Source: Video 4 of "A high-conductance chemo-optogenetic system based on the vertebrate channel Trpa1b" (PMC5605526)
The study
The authors pair the zebrafish cation channel Trpa1b with small-molecule ligands (optovin, 4g6) that act on it under violet light, and test the pair as a tool for controlling neurons and heart muscle.

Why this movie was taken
It is part of the test in non-neuronal cells. Ventral bright-field views of the heart of a living 2 dpf trpa1b-/- larva expressing zTrpa1b (with 2A-EGFP; fluorescence not shown) in cardiomyocytes. It was pretreated with 10 µM optovin, and ivabradine was injected into the pericardial space to inhibit its own pacemaker. Pulses of 415 nm light (30 ms) were aimed at a small circle (about 1260 µm²) on the atrium. Eight panels: top left is before photoactivation; the others are at 0.3, 0.5, 1.0, 1.3, 2.0, 3.3 and 10.0 Hz stimulation (first number of each label; the second is the authors' own readout, so judge from the images). Capture about 100 frames/s; the printed clock runs 0 to about 19.9, apparently seconds. No scale bar given.

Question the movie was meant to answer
How does the heart's motion compare between panels, before stimulation and at each light-pulse frequency?

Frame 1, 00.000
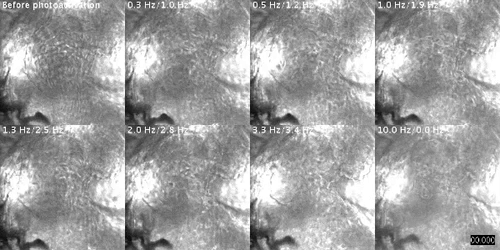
The system is the two-chambered heart of a 2 dpf zebrafish, in which thin-walled atrium and ventricle contract in sequence. In such hearts, pacemaker cells at the atrial inflow depolarise spontaneously, partly through HCN channels. Excitation crosses the atrium through gap junctions, slows at the atrioventricular canal, then reaches the ventricle, and calcium entry triggers contraction at each step. Ivabradine blocks HCN current, so the native rhythm should be slowed, though not necessarily abolished.

Violet light lets optovin open zTrpa1b, a calcium-permeable cation channel, in cardiomyocytes. Current from the small illuminated atrial patch should bring its cells to threshold and launch a wave through the unlit heart. The trpa1b-/- background removes the larva's own channels. The test is whether beats follow each pulse, and whether fast pulses fail because channels close too slowly or cells stay depolarised or refractory.

At clock zero, the same dark, probably pigmented landmark recurs across panels, consistent with one larva. Within that stable surround, cardiac tissue and blood-cell texture differ: arc-like before photoactivation, smoother at 10 Hz, with the tissue edge differently placed at 3.3 Hz. These probably reflect different contraction states or slight focus differences; one frame cannot establish beating, rate or arrest.

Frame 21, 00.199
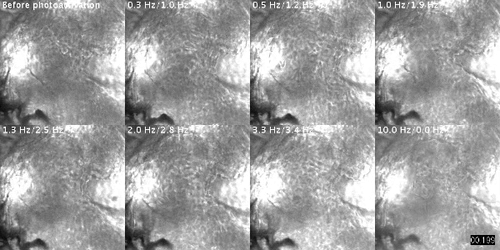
Cardiomyocytes are contracting and relaxing at different phases in different panels; the heart beats even before photoactivation, so ivabradine has not silenced it. In that panel the arc-like texture holds for about 0.16 s, then disappears within some 40 ms as the tissue is redrawn. That speed fits a propagated contraction squeezing a filled chamber, probably as gap junctions spread excitation and calcium entry engages the myofilaments. It also favours mechanical state over focus as the source of that arc pattern.

At 1.0 Hz the wall shifts progressively from about 0.1 s and stays displaced. At 1.3 Hz a similar displacement has largely reversed by 0.2 s, and at 3.3 Hz the initially displaced edge settles back, probably as calcium is cleared. The 2.0 Hz heart is only starting to change. The 0.3 and 0.5 Hz hearts change little, consistent with a pause between beats.

The 10 Hz heart shows no clear wall movement, but 0.2 s cannot distinguish arrest from a long diastole. The light is just detectable as a faint flash inside the rounded chamber, which is therefore probably the atrium. At 1.0 Hz it falls near 0.12 s, when the wall is already starting to move, so that beat cannot be assigned to zTrpa1b.

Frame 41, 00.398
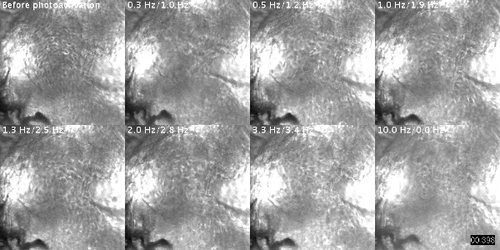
The heart is completing its first visible contraction-relaxation cycles. At 3.3 Hz, the tissue edge that was displaced at clock zero and then settled is drawn toward the heart again near 0.28 s and returns. This spacing of about 0.3 s is close to the pulse interval, so the beat may be following zTrpa1b-driven depolarisation, but one repeat cannot exclude a native rhythm. At 2.0 Hz, the edge moves at about 0.24-0.28 s and recovers by 0.36 s, a brief twitch probably ended by repolarisation and calcium removal. The faint flash on the atrium comes near 0.28 s, when this contraction is already at its peak, so that pulse did not start it.

At 1.0 Hz the heart relaxes by about 0.3 s. Before photoactivation, the arc-like texture returns by 0.36 s, probably as blood refills the chamber. The 0.3 Hz heart now begins contracting, while 0.5 Hz remains quiet until about 0.4 s.

At 10 Hz there is still no clear beat, although about four pulses have arrived. Its smooth texture might mean sparse blood or sustained contraction, perhaps from prolonged depolarisation, but a long pause remains possible.

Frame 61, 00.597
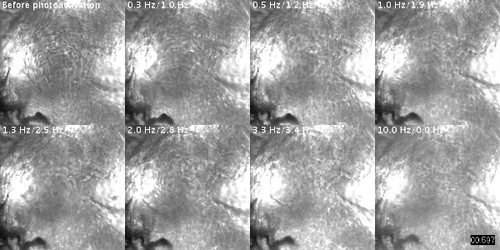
The hearts at 1.0, 1.3 and 2.0 Hz now appear to beat more often than they are lit. At 1.3 Hz a second contraction begins near 0.52 s, about 0.4 s after the first, although pulses are about 0.8 s apart. At 1.0 and 2.0 Hz the wall and blood-cell texture begin changing again by 0.6 s, again sooner than one pulse per beat allows. Some beats must therefore arise between pulses, probably from residual pacemaking, or from zTrpa1b current outlasting the light and hastening the next threshold crossing.

At 3.3 Hz a third contraction near 0.56-0.60 s keeps the roughly 0.3 s spacing. That is compatible with one-to-one capture, but a heart whose own rate happened to lie near the pulse rate would look the same over three beats. The 0.5 Hz heart makes its first contraction, shifting mostly within 80 ms around 0.44 s and recovering over about 0.1 s. No flash has reached that atrium yet in this record, so this beat was not launched by a pulse. The 0.3 Hz heart relaxes, also without a flash so far.

The unstimulated heart stays in its filled, arc-textured state, and at 10 Hz there is still no beat.

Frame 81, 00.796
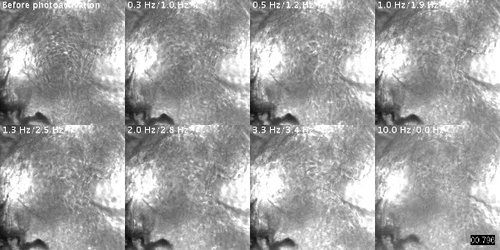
The 1.0 and 2.0 Hz hearts complete a second beat, which gives their first measurable intervals. At 1.0 Hz the wall is fully displaced by 0.64-0.68 s and has largely returned by 0.76 s, about 0.45 s after its first beat. At 2.0 Hz the edge is drawn in near 0.64-0.68 s and recovers by about 0.76 s, roughly 0.4 s after the last; the next flash on the atrium comes only near 0.80 s, after the heart has relaxed. Both therefore still outpace their pulses. The extra beats probably arise from residual pacemaking or lingering zTrpa1b inward current bringing cells to threshold early; the movie cannot separate these.

The 1.3 and 3.3 Hz hearts relax, and coarser blood-cell texture reappears, probably as blood refills them. The 0.3 and 0.5 Hz hearts are in diastole too, with arc-like texture returning at 0.3 Hz, resembling the unstimulated heart, which remains filled and quiet.

At 10 Hz the tissue still shows no beat after about eight pulses. That fits sustained depolarisation keeping sodium and calcium channels inactivated, but a pause as long as the unstimulated heart's is not yet excluded.

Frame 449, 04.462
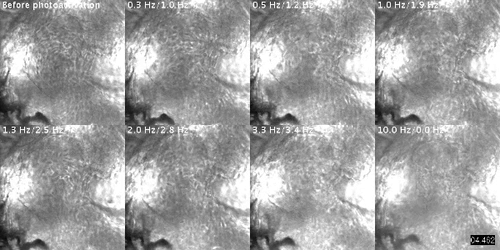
The hearts lit at 0.3-3.3 Hz keep cycling without drifting, while the 10 Hz heart is held still in a contracted-looking state. After nearly 4 s of further pulses, tissue edges at 0.3-2.0 Hz return to their earlier diastolic positions; at 3.3 Hz the movement is only about a quarter of that at 0.3-1.0 Hz and relaxation is less complete, as expected when beats leave little time to clear calcium and refill.

At 1.0 Hz the wall is displaced near 3.75 and again near 4.26 s, a 0.5 s interval. At 2.0 Hz an ordinary beat peaks near 4.30 s; at 4.38 s the body wall jerks together with both lateral edges, so this is probably a body twitch, not a stronger heartbeat. The 0.3 Hz heart beats at 1.31, 2.63 and 3.63 s. The unstimulated heart beats only at 2.99 and 4.30 s, so its slow native rhythm persists and is slower than at 0.3 Hz.

The 10 Hz heart does not beat through some 43 pulses. Its adjacent pigment and tissue edge sit about where contractions pull them in the other panels, although the body wall is nearly aligned. That favours sustained depolarisation with sustained tension over a long diastole, but a focus or position shift could contribute, and membrane voltage is not measured.

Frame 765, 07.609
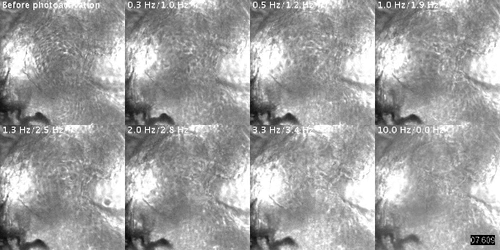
The heart keeps the same rate-dependent behaviour after about 3 s more of pulsing, with no visible fatigue. Before photoactivation, the heart beats only at about 5.26 and 7.41 s. The arc-textured chamber stays filled from 6.81 to 7.21 s, contracts at about 7.33-7.41 s, tugging the adjacent pigment, and has its arcs back by 7.61 s. Long filling and a short contraction suggest that ivabradine has slowed pacemaking while leaving excitation-contraction coupling intact. The 5.26 s beat follows a pause of only 1 s and moves the tissue less than the 7.41 s beat, which follows 2.1 s, probably because fuller filling and recovery give a stronger beat.

At 1.0 Hz the wall is displaced at 6.77 and 7.33 s, again about two beats per pulse. The 2.0 Hz heart contracts near 6.81, 7.17 and 7.53 s, still ahead of its pulses. Persistence of these extra beats argues against a transient response to light onset, but does not separate native pacing from lingering zTrpa1b current.

The unstimulated heart has now beaten five times since the start, the 10 Hz heart not once. A merely slow native rhythm is therefore an increasingly poor explanation, and a light-dependent block of excitation, probably from sustained depolarisation, a better one.

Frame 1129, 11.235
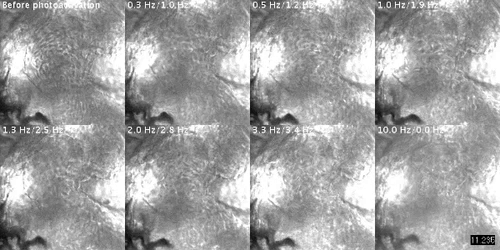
The heart beats faster as light pulses come more often, in a graded way that neither one-to-one pacing nor a fixed native rhythm explains. At 1.3 Hz the chamber contracts at 10.44, 10.84 and 11.24 s, drawing the adjacent tissue edge inward and relaxing between beats; a fast flutter of the whole image overlaps these beats but does not change their spacing. That 0.4 s spacing is almost exactly two beats per pulse. At 1.0 Hz the edge is pulled in near 10.52 and 11.08 s, a 0.56 s interval. The 0.3 Hz heart contracts at 10.36 and 11.20 s, 0.84 s apart.

The unstimulated chamber beats at 8.65 s and then stays filled and arc-textured to the end of this interval, a pause of more than 2.5 s. Graded acceleration would fit zTrpa1b current outlasting each flash, partly depolarising the atrium and speeding the next threshold crossing, better than residual pacemaking alone; a direct light effect or fading ivabradine cannot be excluded here.

The 10 Hz heart remains still, apart from slight brief shifts of the surrounding tissue near 6.5 and 10.3 s, which are too small and too widespread to be beats. It has now been silent longer than any pause of the unstimulated heart so far, so arrest, probably by sustained depolarisation, is much the likelier reading.

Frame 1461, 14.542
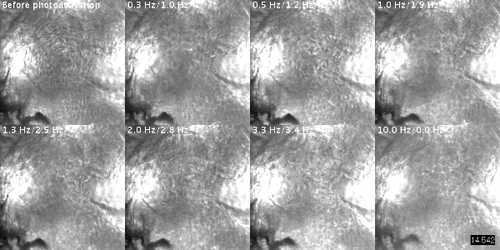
Even sparse pulses go with a faster heart than none: the 0.3 Hz heart now beats about twice as often as the unstimulated one. Before photoactivation, the chamber beats at 11.67 s, stays filled and arc-textured until about 14.14 s, contracts at 14.26-14.34 s, tugging the adjacent pigment, and regains arcs by 14.54 s. A gap of about 2.6 s shows how slow and irregular the rhythm under ivabradine is. The 0.3 Hz heart contracts at 12.55, 13.55 and 14.50 s, about 1 s apart, although its atrium is lit only once in this interval, near 13.35 s. Most of these beats are therefore not launched by a flash; zTrpa1b current decaying over seconds could speed the native pacemaker, or ivabradine may be weaker in that recording.

The 1.0 Hz wall is drawn in near 13.94 and again at 14.46 s, preserving its roughly 0.5 s interval and arguing against gradual desensitisation.

The 10 Hz heart shows subtly altered texture near 12.7-12.9 s but no clear wall movement, and nothing repeats at a beat rate while flashes keep reaching the atrium. That strengthens the case for arrest; the lack of recovery suggests the block persists while pulsing continues.

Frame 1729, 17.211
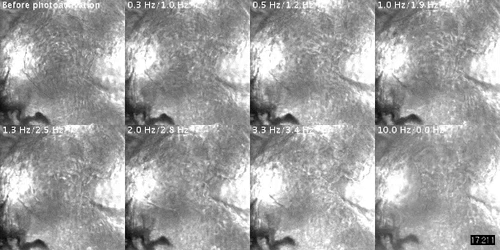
The 2.0 Hz heart still beats ahead of its pulses late in the record. Its tissue edge is drawn inward at 16.53, 16.89 and 17.25 s and relaxes in between. These gaps of about 0.36 s are shorter than the 0.5 s pulse spacing, and the flashes fall at a different point of each beat, so individual pulses do not trigger the beats. Lingering zTrpa1b current that steadily biases the pacemaker would fit. The 1.0 Hz wall is pulled in at 16.49 and 16.97 s, so its roughly 0.5 s interval also holds, with no sign of fatigue.

The unstimulated chamber loses its arcs by 16.81 s, contracts by 16.89 s and is refilling by about 17.01-17.13 s. That beat comes 2.5 s after the last, so the slow native rhythm continues.

In the 10 Hz panel, pigment, tissue edges and the body wall all jump near 16.26-16.34 s and settle within about 0.1-0.2 s, leaving only a slight lasting shift. Because the body wall moves too, this is probably a body twitch, and no further beat follows it. The heart otherwise stays still. Its 0.1 s pulse spacing is shorter than any beat interval measured here, probably leaving too little time for repolarisation and recovery of inactivated channels.

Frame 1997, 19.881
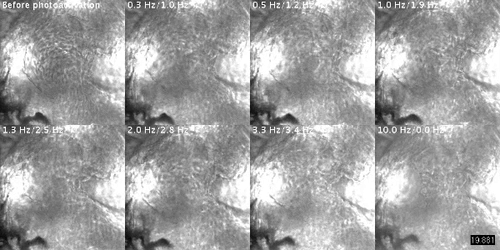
The heart ends the record with a rate that still rises with the pulse rate, from a slow native rhythm to arrest. Before photoactivation, the filled chamber loses its arcs and tugs the pigment near 19.48 s, then refills; this is its first beat since 16.85 s. The 0.3 and 0.5 Hz hearts beat near 19.8 s, after gaps of about 1.2 s, so even sparse pulses go with shorter pauses than none. At 3.3 Hz the tissue edge is drawn toward the heart near 19.24 and 19.56 s, keeping the roughly 0.3 s interval but moving much less than at lower rates.

Rates at 1.0-2.0 Hz exceed the pulse rate yet rise with it, as if lingering zTrpa1b current depolarises the atrium between flashes. The 3.3 Hz match is not one-to-one capture: over the record the beats come slightly faster than the faint flashes and slip past them by nearly one and a half pulse cycles. It is better read as part of the same graded acceleration.

The 10 Hz heart stays still apart from the earlier body twitch. Sustained depolarisation and channel inactivation remain the likeliest cause; the movie shows neither voltage nor recovery after the light stops, so reversibility is untested here.

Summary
The 2 dpf heart beats when pacemaker depolarisation spreads through coupled cardiomyocytes and triggers calcium entry. Ivabradine blocks the HCN pacemaker current and slows the early zebrafish heart (PMC9281569). Violet light adds a second inward current, through optovin-bound zTrpa1b in an atrial patch, where faint flashes are just detectable. Before photoactivation the heart beats slowly and irregularly, 10 times in 19.9 s with pauses of 1-3 s. Mean rates are 0.47 beats per second before light, then 0.93, 1.24, 1.91, 2.43, 2.8 and 3.3 at 0.3, 0.5, 1.0, 1.3, 2.0 and 3.3 Hz, steady through the record. At 10 Hz no beat was seen. Tissue movement per beat is largest at 0.3-1.0 Hz, about half of that at 1.3-2.0 Hz and a quarter at 3.3 Hz. Depolarisation that outlasts each flash probably speeds the pacemaker when modest and arrests the heart when sustained; in mouse hearts, light-induced depolarisation slows conduction and prolongs refractoriness, probably through partial sodium-channel inactivation (PMC9054908). Voltage was not measured.

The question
The movie answers this clearly for rate. Beating is slowest before stimulation, about twice as fast at 0.3 Hz, rises at every step to 3.3 Hz, and stops at 10 Hz. Up to 2.0 Hz the heart outpaces its pulses: about 2.9 beats per pulse at 0.3 Hz, 2.6 at 0.5, 2.0 at 1.0 and 1.3, and 1.4 at 2.0. At 3.3 Hz the rates nearly match, but beats slip past the flashes by about 1.4 cycles, so this is not one-to-one pacing. The 10 Hz heart shows no rhythm anywhere in its panel; the jump near 16.3 s moves the body wall too and is probably a body twitch. What the movie cannot show is why the rate rises: each rate is one recording of, apparently, one larva, the order is not given, and recovery after light is not shown.

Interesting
First, light seems to set the rate without triggering beats. At 0.3, 0.5 and 2.0 Hz beats fall at any time relative to the flashes, and at 0.3-0.5 Hz the interval does not clearly depend on time since the last one. At 1.3 Hz beats hold a nearly fixed two-per-pulse timing, and at 1.0 Hz they do so for about 8 s before drifting. This suggests a slow background depolarisation, with weak entrainment near two-to-one. In the companion 4g6 movie, at 1.0 and 1.2 Hz, beats follow each flash after about 0.2-0.35 s, so true pacing is recognisable. Moderately sure; fading ivabradine is an alternative. Test with atrial voltage imaging, randomised pulse rates and no-optovin controls.

Second, the arrested heart looks contracted, not relaxed. At 10 Hz the adjacent pigment and tissue edge sit about where contractions pull them in the other panels, with the body wall nearly aligned. Calcium entering through zTrpa1b or sustained depolarisation could hold tension. Moderate confidence, since position or focus may differ; test with calcium imaging and release of the light.

Third, faster beats move less tissue, and before photoactivation beats after short pauses are smaller than those after long ones. Shorter filling or incomplete recovery may limit each beat, so a faster rate might not raise output. Moderate confidence for the movement, low for output; test by measuring chamber volume and blood flow at each rate.

